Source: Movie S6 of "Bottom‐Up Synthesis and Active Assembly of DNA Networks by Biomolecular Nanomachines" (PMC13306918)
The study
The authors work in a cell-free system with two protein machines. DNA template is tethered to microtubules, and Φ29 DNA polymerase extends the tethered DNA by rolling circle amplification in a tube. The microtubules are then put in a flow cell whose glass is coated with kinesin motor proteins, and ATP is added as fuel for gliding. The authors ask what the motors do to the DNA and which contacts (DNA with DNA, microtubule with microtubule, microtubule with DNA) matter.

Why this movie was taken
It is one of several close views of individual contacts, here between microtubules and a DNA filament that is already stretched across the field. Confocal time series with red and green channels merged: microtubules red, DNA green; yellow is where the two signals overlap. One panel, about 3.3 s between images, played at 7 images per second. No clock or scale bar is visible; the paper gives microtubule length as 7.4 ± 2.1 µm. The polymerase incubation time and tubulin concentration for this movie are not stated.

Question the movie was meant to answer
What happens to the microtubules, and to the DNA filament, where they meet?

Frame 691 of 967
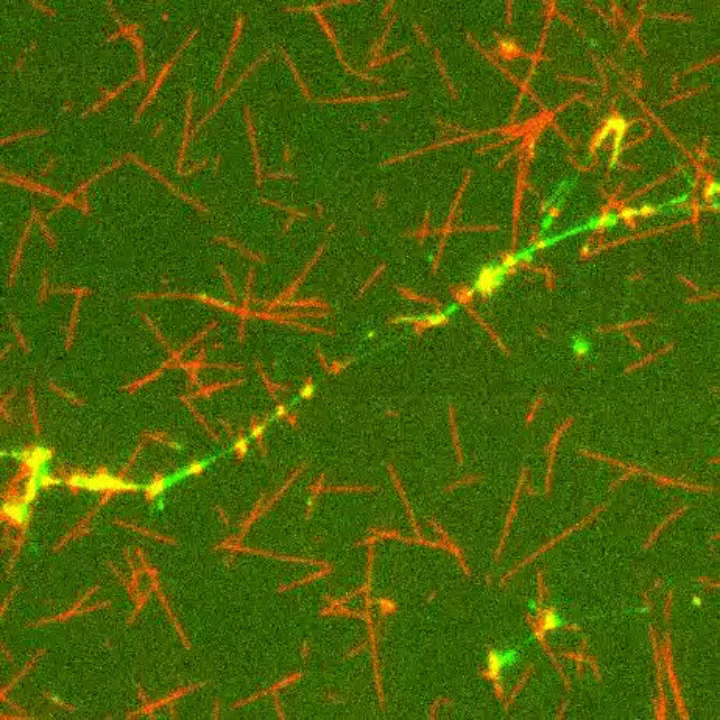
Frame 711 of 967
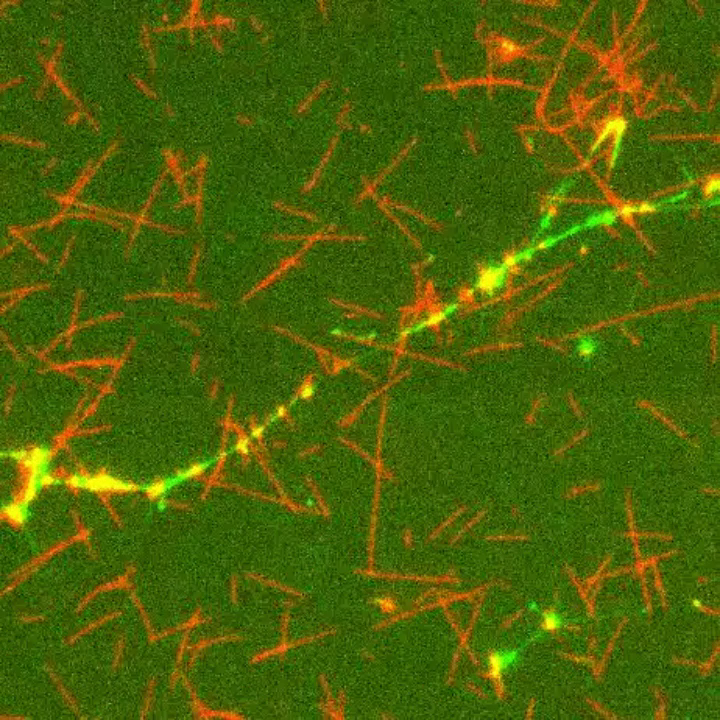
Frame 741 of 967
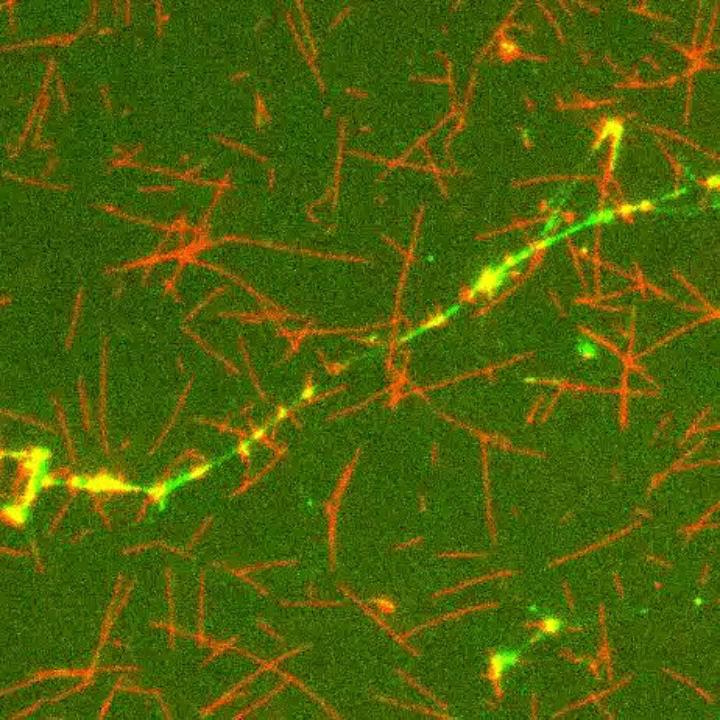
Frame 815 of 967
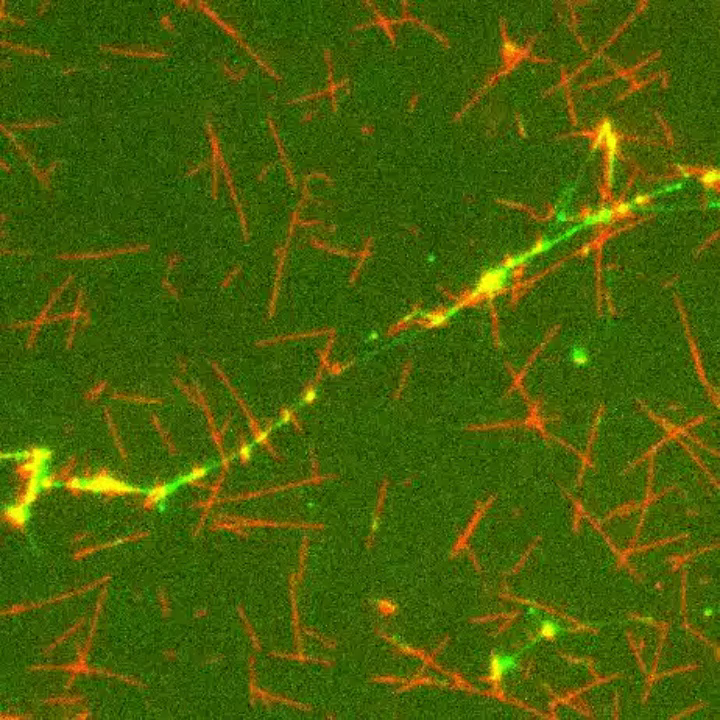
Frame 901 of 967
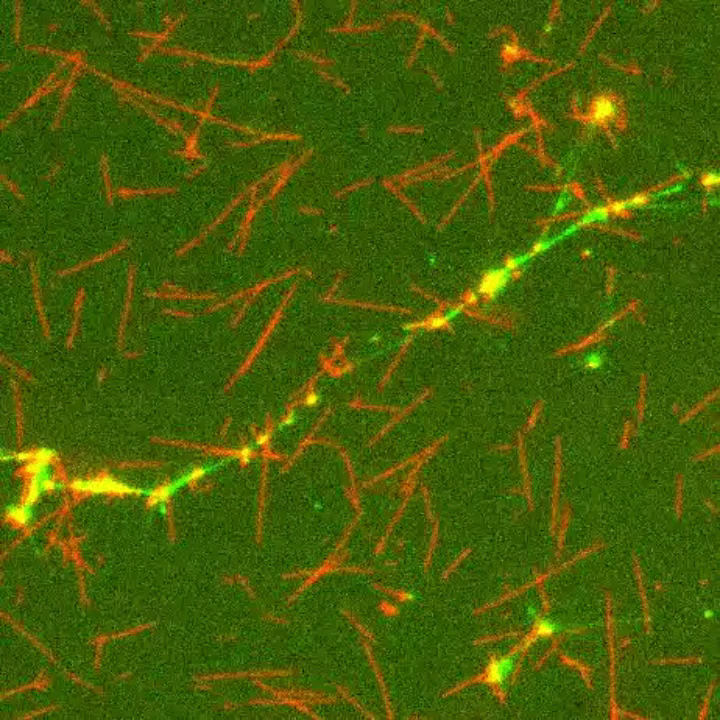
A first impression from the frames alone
One long microtubule is held for about 75 s while a DNA arm stretches, then escapes and the arm recoils. Shown: a full-length microtubule stops across the junction with its rear in the arm, the arm lengthens by about 1 µm, the microtubule leaves at normal gliding speed, and the arm shortens by about 1.5 µm within two images. Others cross the same junction freely during the hold. The held microtubule stays straight, as expected if it is held at its trailing end; one blocked at its front would tend to buckle and curl. This is the clearest load-and-release cycle, and it suggests that where the tether sits decides between stalling and looping.

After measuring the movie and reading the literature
A microtubule stretches DNA, stalls, then escapes
In one event, an 11.5 µm microtubule gliding on motors was held for about 75 seconds while a DNA arm beside it stretched by about 1.2 µm, then it left at normal speed as the arm shortened again, a hold-and-release behaviour the paper already describes for another movie.

Microtubules here glide over fixed kinesin and may carry DNA. The question was whether one long microtubule was caught by a DNA arm, loaded it, and let go. Three tests could not be run: polarity, force and the position of the tether. A fourth came out weak: once the shared time trend is removed, tip and arm-end positions correlate at only 0.54, and their steps not significantly. I therefore claim shared slow creep and joint release, not close coupling.

Within those limits, 1 event of 1 is clear. With repeated video frames removed and the 50 µm field used for scale, the tip arrives at 0.61 µm/s, stops by frame 737 and stays within about 1 µm to frame 831, 73 s. The arm end, steady beforehand, moves out by 17 px, 1.2 µm, beginning a few images after the stop. In the two images in which the tip departs, it returns by about 21 px, 1.45 µm. The gain exceeds all 34 earlier windows of equal length, and none of 76 windows from frame 500 to 831 shows such a drop; two windows before frame 500 do, and were not examined. The microtubule leaves at about 0.6 µm/s, against 0.55 µm/s for free ones. It persists 29 images in a strip below the filament, where 14 other passing features last nine or fewer.

Two images show an extended tip. A short microtubule sliding the other way accounts for them, and the held tip is unchanged before and after, so a swap is unlikely. The freed microtubule is 166 px, 11.5 µm, long, which puts its held rear inside the arm. Attachment near the rear is inferred. That tether position chooses between stalling and looping is untested.

The paper already states the principle: pull and elasticity balance with no net movement, and motion resumes when the fibre breaks (Fig. 5B, Movie S5). It cites movies including S6 for microtubules without visible DNA crossing DNA unchanged. This event is not a contradiction if this microtubule carried DNA, which was not resolved. Figures 1-3 and 5 and the supplement text show no other account of it. Stretch, stall and recoil of a DNA spring is also published for single KIF1A motors.

What remains is small: here the visible arm shortened but was not lost, so a weaker link may have failed. No repeat was measured in 5 other movies, and my detector was poor. This is a measured example of a described behaviour.

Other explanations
1. Two microtubules mistaken for one (about 6%). For: tip reads jump at f755-759. Against: a short counter-moving microtubule accounts for them, and the tip is at 302-308 before and after.
2. Held by a surface defect or dead motor, arm stretch coincidental (about 6%). For: weak detrended correlation. Against: arm gain 18 px versus at most 12 px in 34 earlier windows, and a 22 px drop in the escape images where none of 76 windows from f500 to f831 exceeds 9 px.
3. Other microtubules or the red fragment between arm and filament carry the load (about 7%). For: the fragment stays after release and other red filaments overlap the held one at f785-815. Against: release of arm and long microtubule together.
4. Drift, focus, repeats or colour bleed (about 1%). Against: fixed left DNA moves 0.5 px or less in y over f699-827; repeats removed; effect seen in raw green. Bleed correction gave an unstable trace, so this rests on raw green.

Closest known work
PMC13306918 (opened, source paper) is nearest: same stretch, force balance, release and resumed gliding. What is left as new is small: one measured case in S6, with slow creep, and an arm that shortens to its earlier length rather than being lost as in Fig. 5B.

PMC13016605 (opened): single KIF1A stretches a DNA nanospring, stalls up to tens of seconds, detaches, and the spring retracts; same cycle, but a calibrated single motor on a fixed microtubule.

PMC12056559 (opened): simulated filaments pinned at one end buckle, rotate or beat; contrasting outcome, no DNA or release.

PMC13384492 (abstract only, not opened): DNA tensiometer for kinesin detachment. The source paper's refs 40-43 (earlier DNA stretching on microtubules) were not opened.

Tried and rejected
Bleed-corrected green for the arm end: unstable. Tip-arm correlation as proof of coupling: mostly shared trend, so dropped. Automatic search for sudden DNA loss: found mainly focus blobs and crossings. A second hold at the left junction (f699-751): the microtubule glides freely upward. DNA remnant on the escaped rear: inconclusive. Fig. 5B event in Movie S5: not located in the corner searched. Two large arm-end drops before f500: not examined.

